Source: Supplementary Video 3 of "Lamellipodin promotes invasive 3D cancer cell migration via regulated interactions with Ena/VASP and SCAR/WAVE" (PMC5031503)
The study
The authors change the level of Lpd, a protein that binds the actin regulators Ena/VASP and Scar/WAVE, in cancer cells, and test what it does in membrane protrusion, migration, invasion and metastasis.

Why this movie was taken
It belongs to the experiments in which MTLn3 rat mammary adenocarcinoma cells, carrying either a control shRNA or an shRNA against Lpd, are stimulated with EGF (5 nM) added uniformly to the bath and filmed by time-lapse. The movie is a single greyscale panel of unlabelled cells in transmitted light (it looks like differential interference contrast); there is no fluorescent marker. One cell is near the centre, with parts of neighbours at the borders. The printed clock runs from 00:00 to 10:00, read as min:s, over 201 frames, so about 3 s per frame. There is no scale bar. Unsure: which shRNA these cells carry (control is likely from the file order, but no label says so), and whether EGF was added at 00:00 or later.

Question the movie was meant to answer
Does the cell edge change after EGF is added, and if so when, where and by how much?

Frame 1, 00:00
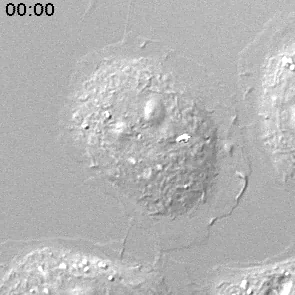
The central MTLn3 cell appears to be resting: it is already spread and attached, with no broad, sharply ridged protrusive front, though one frame cannot show whether its edge is moving. Its thick body is packed with organelles and vesicles, and the smooth oval relief within a less granular area is probably a nucleolus inside the nucleus. Around the body lies a much thinner, organelle-poor lamella, whose faint border is clearest along the top and on the side facing the right-hand neighbour. Thin strands running from the margin are probably retraction fibres or adhesive tethers, and the thicker curved ridge at the lower right edge may be a small ruffle or fold.

In MTLn3 cells, EGF is known to activate its receptor and, through PI3K, Rac and cofilin signalling, to trigger actin polymerisation at the membrane, usually within a minute or so. Scar/WAVE switches on Arp2/3 to build branched actin, while Ena/VASP speeds filament elongation. Lpd binds both at the leading edge, so its level could tune how far the membrane advances.

Because EGF reaches the whole bath, protrusion could arise around the perimeter rather than on one side. This thin margin is the baseline to compare, although EGF may already be present.

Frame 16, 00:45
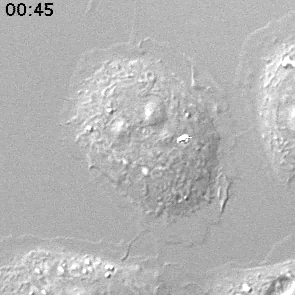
The central cell's edge is already active, and on its right flank it is losing ground rather than spreading. The curved ridge at the lower right is the lamella's own outer border lifted into a fold: it bends into a hook, shortens and travels toward the cell body, and the thin margin facing the right-hand neighbour goes with it, by about a tenth of the body's width. This is how a ruffle behaves when membrane raised by actin is carried back by retrograde flow and does not hold to the substrate. By about 00:24 further short ridges stand on the upper-right lamella, so ruffling is not confined to one spot.

Elsewhere the cell holds still. The top and bottom margins keep their place, and the top is only more sharply outlined; a slight focus shift near 00:24 may contribute to this and to the new round vesicle beside the nucleus. The lower-left neighbour's border creeps outward only slightly.

Ruffling with local withdrawal suggests that actin is assembling but adhesion there is weak. This could be basal activity or the first, weak response to EGF; the timing of its addition decides which.

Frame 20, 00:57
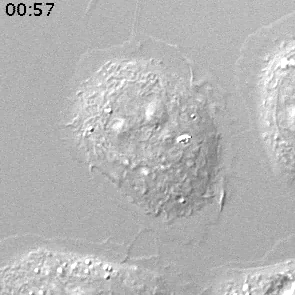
The central cell is still turning over its edge without spreading. On its lower-right lamella, the paired ridges of the ruffle draw together into one short, narrow ridge and shift slightly toward the cell body. This continues the inward movement seen earlier and fits a raised fold flattening as actin disassembles and flows rearward. At the top margin, a small curl also flattens by about 00:51, leaving a smoother edge in nearly the same place. The ridge at the upper right persists along the margin, so these sites are not changing in step.

A small vesicle to the right of the nucleus moves a short way outward, probably ordinary organelle transport. The focal plane shifts again here, so the altered texture of the cell body and the fainter lower margin cannot be read as remodelling or withdrawal.

Two ruffles subside with no margin advancing, so nearly a minute in there is still no cell-wide protrusive response. The activity so far looks more like basal ruffling, though a delayed EGF response remains possible.

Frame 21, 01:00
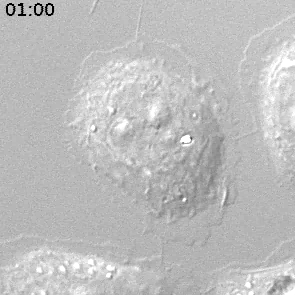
The central MTLn3 cell shows no convincing protrusion or withdrawal in these three seconds, but its surroundings have probably just changed. All the cells and their tethers shift together by about 2% of the body's width, focus drops toward the substrate and the whole field brightens by about 5%, so the displacement is not migration and the clearer edges are not growth. A companion recording from the same study jolts and brightens at the same clock time, so EGF addition is the likeliest cause, although no label says so. If so, the first minute was the unstimulated baseline: ruffling, with some withdrawal on the right flank.

The lower plane shows more of the cell's underside. Faint parallel streaks in the right side of the body may be ventral actin bundles or membrane folds. At the lower right, a thin border now lies outside the persistent ridge. That ridge was the cell's outer margin until about 00:45, so either a new thin sheet has started past it or the focus change has revealed one. The upper-right ridge has faded, but focus alone could explain that.

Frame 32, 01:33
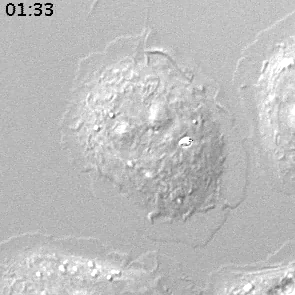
The central MTLn3 cell has now begun to spread, pushing thin, organelle-poor lamellipodia out at several places around its perimeter. The start is staggered. A smooth sheet leaves the side facing the right-hand neighbour at about 01:10–01:18 and reaches roughly a tenth of the body's width beyond its earlier edge. The top, bottom and, very faintly, lower-left margins follow near 01:24–01:27, and the upper-left margin bulges into scalloped lobes from about 01:30. The thick body stays put, so this is protrusion, not migration.

The upper-right margin behaves differently: from 01:12 it rises into a strong curved ridge that moves inward, a ruffle where membrane probably failed to adhere. The older lower-right ridge is overtaken by the new border and left behind near the body.

The neighbours' margins set off within the same few seconds, favouring a shared stimulus, presumably EGF. If it was added near 01:00, the first margin answered in 10–20 s and most within half a minute. In MTLn3 cells, cofilin-generated barbed ends peak about 60 s after EGF and Arp2/3 branching about 180 s (PMC5066228), so this early advance may rest mainly on the first of these, though neither is visible here.

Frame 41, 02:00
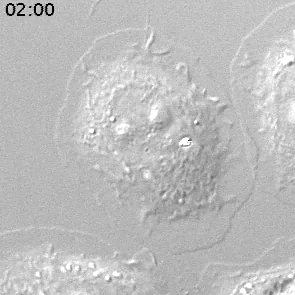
The central MTLn3 cell is now in full spreading, and its separate lamellipodial lobes have joined into broad, smooth sheets. The scalloped upper-left margin fills out into one continuous arc. On the lower right, the notch between two lobes is overtaken, leaving its ridge stranded inside the lamella. The right and lower fronts gain a further 3–7% of the body's width in about 27 s, while the nucleus and large inclusion stay put. Probably branched actin now grows along most of the membrane, with Ena/VASP elongation and adhesion keeping the fronts even and flat.

The upper-right ruffle shortens and breaks into small curls as a faint border emerges outside it, suggesting a switch from lifted membrane to a flat sheet. The lower-left flank advances too, by about as much, but its edge runs in the direction where this contrast is weakest and is easy to miss.

All the neighbours extend and smooth their margins, strengthening the case for bath EGF. The right neighbour's edge meets the central cell's at about 01:42, and by 01:57 the two outlines appear to cross, as if one lamella is sliding over the other.

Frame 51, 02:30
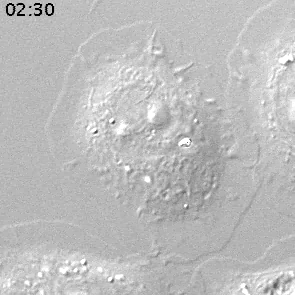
The central MTLn3 cell keeps spreading, and its two main fronts advance at much the same pace: the free upper-left lamellipodium and the lower-right front each gain about 5% of the body's width in 30 s. Actin assembly in both probably still outpaces retrograde flow, with adhesion holding the sheets flat. The lower-right front straightens as its notch fills in, and the stranded ridge there fades. The faint lower-left edge also creeps outward.

Where the cell faces its right neighbour, its margin stops gaining and from about 02:15 short, curved ridges appear. The two outlines stay crossed, the central cell's edge lying beyond the neighbour's, which favours overlapping lamellae over a clean stop at contact. The lower fronts of the central cell and its lower-right neighbour are now almost touching.

The upper-right margin has peaked and starts to slip back, while its ruffles reorganise into folds and a small ring-like profile just below the tether. A ridge rises where the upper-left arc turns into the lower-left flank. The nucleus stays put while two vesicles in the lower body drift slightly outward, perhaps as the body flattens. The neighbours extend too, although the lower-right one has nearly stopped.

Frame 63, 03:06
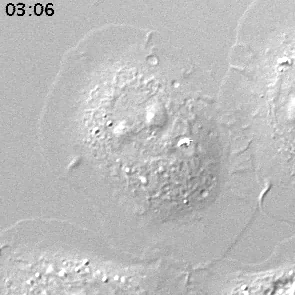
The central MTLn3 cell is still spreading, but protrusion is no longer general. Its upper-left lamellipodium advances another 5–7% of the body's width along its shoulder and loses most of its notch, and the lower-right front gains a similar distance. The lower-left flank still creeps outward as a faint edge, with the thickened ridge standing where it joins the arc. The upper-right margin instead withdraws, together with the stretch just beside the top tether, so net actin assembly has already failed there.

From about 02:42 a ridge thickens where the upper end of the lower-right front meets the right neighbour. Two advancing sheets may be buckling or overriding each other. The neighbour's left margin keeps advancing while the central cell's edge beneath or above it slips back among fine oblique ridges, which suggests overlap. Below, the central cell has now reached its lower-right neighbour, whose thin margin begins to draw back.

The upper-right folds flatten, leaving round profiles inside the lamella. The one below the tether forms where small folds close into a ring between about 02:30 and 02:50. Its relief is shaded opposite to the dense nucleolus, as expected of a fluid-filled vesicle, so it is probably a macropinosome sealed from a ruffle.

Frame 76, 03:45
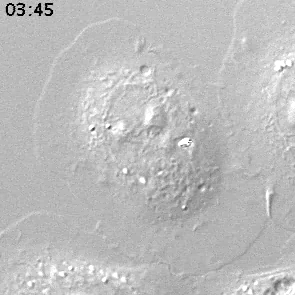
The central MTLn3 cell is still spreading, but protrusion is now fastest toward the lower right. That front gains about a tenth of the body's width in 39 s and bows outward over the space between the neighbours, so contact has not stopped it. The lower-right neighbour's thin margin gives way, withdrawing toward its own body as the front comes on, which looks like contact repulsion acting on that cell only. The upper-left front advances only about 5%, slightly slower than before, while the lower-left edge reaches its furthest point.

The upper-right margin, including the stretch beside the tether, keeps slipping back, so the cell gains on two sides and loses on a third. Folding mostly subsides: the oblique ridges facing the right neighbour fade by about 03:24 as that cell's margin smooths and advances. The thick lower-right ridge persists but straightens and is carried outward, fitting a fold held where two margins meet rather than a ruffle in retrograde flow.

Near the top, the tether-side ridge and the round vesicle below it move toward the nucleus. This inward travel strengthens the macropinosome interpretation, though ordinary vesicle transport would look the same.

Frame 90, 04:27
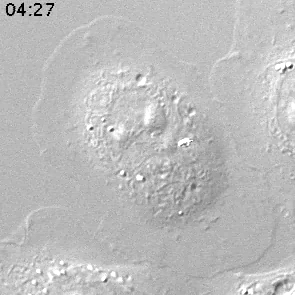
The central MTLn3 cell is still spreading, but protrusion is becoming more local. Its lower-right lamellipodium remains fastest, gaining about a tenth of the body's width in 42 s. The thick ridge at that front's upper end collapses between about 03:51 and 04:06 while the border keeps advancing, so it was a transient fold, not a lasting contact. The upper-left arc gains 3–5%, but the left flank below it has stopped, and the faint lower-left edge beyond has turned round and begins to withdraw, so a notch opens between the two lamellae. There, retrograde flow or weaker adhesion probably now outweighs actin assembly.

The neighbours also lose their smooth outlines. From about 04:00 the right neighbour pushes a rounded lobe toward the central cell beside a stationary stretch of margin. The lower-left neighbour advances one lobe while the adjoining edge withdraws, its first clear retraction.

The top vesicle continues toward the nucleus as the tether-side ridge disappears, consistent with macropinosome traffic but not proof. A focus change probably explains the sharper, worm-like perinuclear organelles.

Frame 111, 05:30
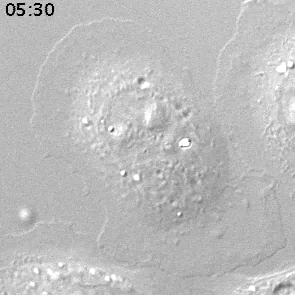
The central MTLn3 cell is approaching a plateau: its lamella stays broad, but net spreading has almost stopped. The lower-right front gains about 7% of the body's width, mostly by 04:48, and stops near 05:00 as it comes up against the thick body of the lower-right neighbour; its edge there then slips back a little. Contact could therefore end this advance. The upper-left arc, which faces open substrate, slows more gradually and still gains about 3–5%, so waning receptor signalling or rising membrane tension may act there.

The lower-left edge withdraws most clearly, by roughly a tenth of the body's width, and the sharp ridge at its lower end is the margin of the concave gap this leaves. Small folds inside the lower-right lamella drift toward the body at roughly 7% of its width per minute, so retrograde flow continues behind a stalled front and actin is probably still assembling. From about 05:09 ridges also rise where this lamella meets the right neighbour.

The right neighbour's lobe smooths into its margin and recedes slightly, while the lower-left neighbour withdraws its lobe, so the slowdown is partly shared. The vesicle at the top has stopped beside the nucleus. Coarser organelle texture reflects focus.

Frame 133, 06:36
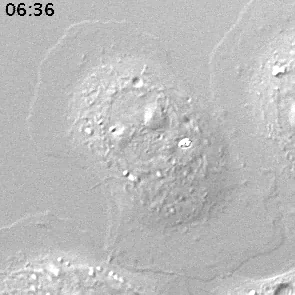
The central MTLn3 cell has passed its plateau: parts of its margin withdraw while others hold or creep forward. Its lower-left side continues the withdrawal already under way, and by about 06:00 its edge has lost nearly all it gained there. From about 06:03 the border of the lower lamella moves a further 5% or so of the body's width toward the body, and by 06:24 it lies as paired ridges running along the edge, with fine strands beside the body. Membrane is probably folding, with retraction fibres left behind, as retrograde flow or contraction outpaces actin assembly and adhesions let go.

The lower-right corner also recedes, by about 5–7% at most, and becomes wavier, while the ridges facing the right neighbour subside. The upper-right margin keeps slipping back. The upper-left arc gains only about 2%, and its top edge recovers from a brief dip before slipping again.

The lower-left neighbour advances its margin again while this cell retreats nearby, and the right neighbour's edge straightens, gaining in one part. So a shared decline in EGF signalling cannot alone explain the withdrawal; local adhesion and tension probably matter too. Two vesicles near the retracting side come together, perhaps by transport or as the cytoplasm is drawn inward.

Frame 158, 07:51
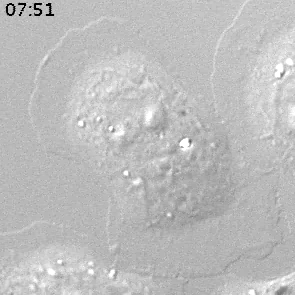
The central MTLn3 cell stays broadly spread but makes no net gain: its margin fluctuates around a stalled position, with local losses now reaching about 5% of the body's width. The upper-left arc turns wavy. Its shoulder creeps out 1–2% and the top apex bulges and relapses, but the left flank below begins a steady withdrawal of about 5%. Actin assembly probably persists in patches, offset by retrograde flow and contraction.

The lower-left withdrawal nearly stops. From about 07:27 a straight ridge appears inside it along the organelle-rich body, perhaps membrane carried inward, though a focus drop after 07:00 may help reveal it. The underside of the lower-right corner slips back about 5% and its border doubles into a small loop, suggesting a fold or overlapping edge.

The lower-left neighbour shows a clearer sequence: a ruffle thickens by 07:00, then subsides as the margin retreats by about 5%. The right neighbour's corner also recedes.

The vesicle above the nucleus had only paused: it shuttles back and forth along the nuclear border, probably by motor-driven transport, and remains traceable although focus softens it.

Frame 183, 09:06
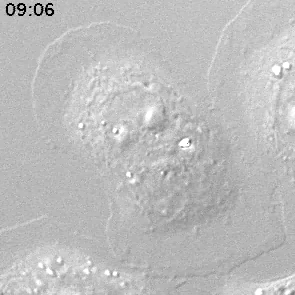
The central MTLn3 cell is holding its spread area by redistributing protrusion: one front tidies and creeps forward while another slips back, so net gain stays near zero. At the lower right, the looped double border resolves by about 08:27 into a single, straighter edge that fills the notch, gaining about 4% of the body's width there. Local actin assembly has probably recovered, smoothing out a fold. The upper-left arc also loses its waviness, but unevenly: its shoulder holds or creeps out by up to 3%, while the top withdraws about 4% and the left flank about 7%, with a faint ridge just inside the arc. At those two ends retrograde flow or tension probably exceeds assembly, so the sheet narrows toward its crest.

The lower-left edge barely moves. The straight ridge inside it is gone by 08:03, so it was transient or focus-dependent, which weakens my suggestion of membrane carried inward.

The lower-left neighbour's margin straightens and advances a few percent, mostly after 08:42, reversing its retreat. The right neighbour's lower margin creeps forward slightly. These unsynchronised cycles favour local control of the edge over a uniform shutdown of EGF signalling.

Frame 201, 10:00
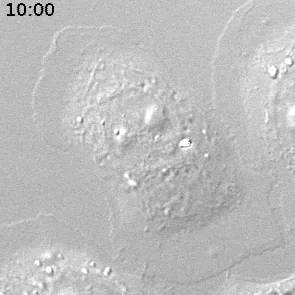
The central MTLn3 cell ends the movie still broadly spread, its edge remodelling without an obvious net gain. The upper-left lamellipodium, smooth at 09:06, thickens along its left shoulder from about 09:24 and then kinks. By 10:00 it is angular: a small corner has pushed out while the margin on either side slips back about 2–5% of the body's width. Actin probably still assembles at the corner, while membrane beside it folds as retrograde flow or tension wins. The lower-right lamella splits its behaviour in the same way: one stretch of its underside gains about 3% while the stretch beside it withdraws about 4%, leaving a step at a fine strand. A single fold inside it travels toward the body at roughly 8% of the body's width per minute, so retrograde flow persists. The lower-left edge barely moves.

The neighbours also change unevenly, supporting local edge control. Small vesicles and parallel streaks, perhaps actin bundles or mitochondria, become visible, but focus may reveal them.

Overall, spreading began between about 01:10 and 01:30, slowed near 05:00 and was largely retained, except at the lower left and upper right, as expected of an EGF response, though without a comparison cell it cannot reveal Lpd's contribution.

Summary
MTLn3 cells spread when actin pushes thin membrane outward faster than retrograde flow pulls it back, while adhesions hold the sheet down. In these cells EGF first raises cofilin-generated barbed ends (peak about 60 s), then Arp2/3 branching (about 180 s), and 5 nM gives a maximal response (PMC5066228); none of these molecules is visible here. Until 01:00 the central cell ruffled, and its right margin withdrew by about a tenth of the body's width. At 01:00 the field shifts, blurs and brightens, as it does at the same time in a companion recording, which probably marks EGF addition. Protrusion then started at about 01:10–01:18 on the right and near 01:24–01:30 elsewhere, with one margin lifting as a ruffle. By 02:00 the lobes had joined into smooth lamellipodia. The nucleus stayed in place, so the cell spread rather than migrated. The lower-right front ran on until about 05:00, the upper-left one slowed gradually, the upper right slipped back from soon after 02:00 and the lower left from about 04:00. To 10:00, local gains and losses roughly balanced, with most of the spread area kept. Neighbours set off within the same seconds.

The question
Largely answered for this cell. The edge changes strongly: compare 00:00 and 01:33 with 03:06 and 06:36. Protrusion starts about 10–30 s after the 01:00 jolt. Relative to the margin at that time, the lower-right front gains about 40–45% of the body's width, the upper left 25–33%, the left flank about a quarter and the top about a fifth. The lower left gains about 15–18% and loses it again by 06:00; the upper right gains little. The lower-right front stops near 05:00, and the main fronts are mostly kept at 10:00. The first minute serves as a baseline, but EGF addition is unlabelled and there is no mock-addition control. The companion cell in Video 4, jolted at the same time, starts most of its advance about two minutes later and withdraws more of it through large ruffles. With one unlabelled cell each, neither shRNA identity nor Lpd's contribution can be judged.

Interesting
1. Uniform EGF produced uneven spreading: lasting at the lower right and upper left, transient at the lower left and upper right (03:06, 06:36). Folds inside the lower-right lamella drift inward at roughly 5–8% of the body's width per minute after the front has stalled, so flow continues and local adhesion or tension may decide where sheets persist. I am confident of the pattern, not the cause. Paxillin and actin imaging on uniform or micropatterned substrate would test it.

2. A round vesicle forms among folds beneath the top margin (02:30–03:06), reaches the nucleus and then shuttles along it. Its relief is shaded opposite to the dense nucleolus, as expected of a fluid-filled vesicle, so a macropinosome is likely. Good confidence in the movement, moderate in the identity. Fluorescent dextran and labelled EGF, with and without a macropinocytosis inhibitor, would test it.

3. Contact had different outcomes. Facing the right neighbour, the two outlines appear to cross (01:57–02:30), suggesting overlap. The lower-right neighbour's thin margin instead withdrew as the front advanced (03:06–04:27), and the front stopped only on nearing that cell's thick body. Contact inhibition may thus act on one partner more than the other. Moderate confidence. Differently coloured membrane labels in mixed cells, imaged in z, would test it.

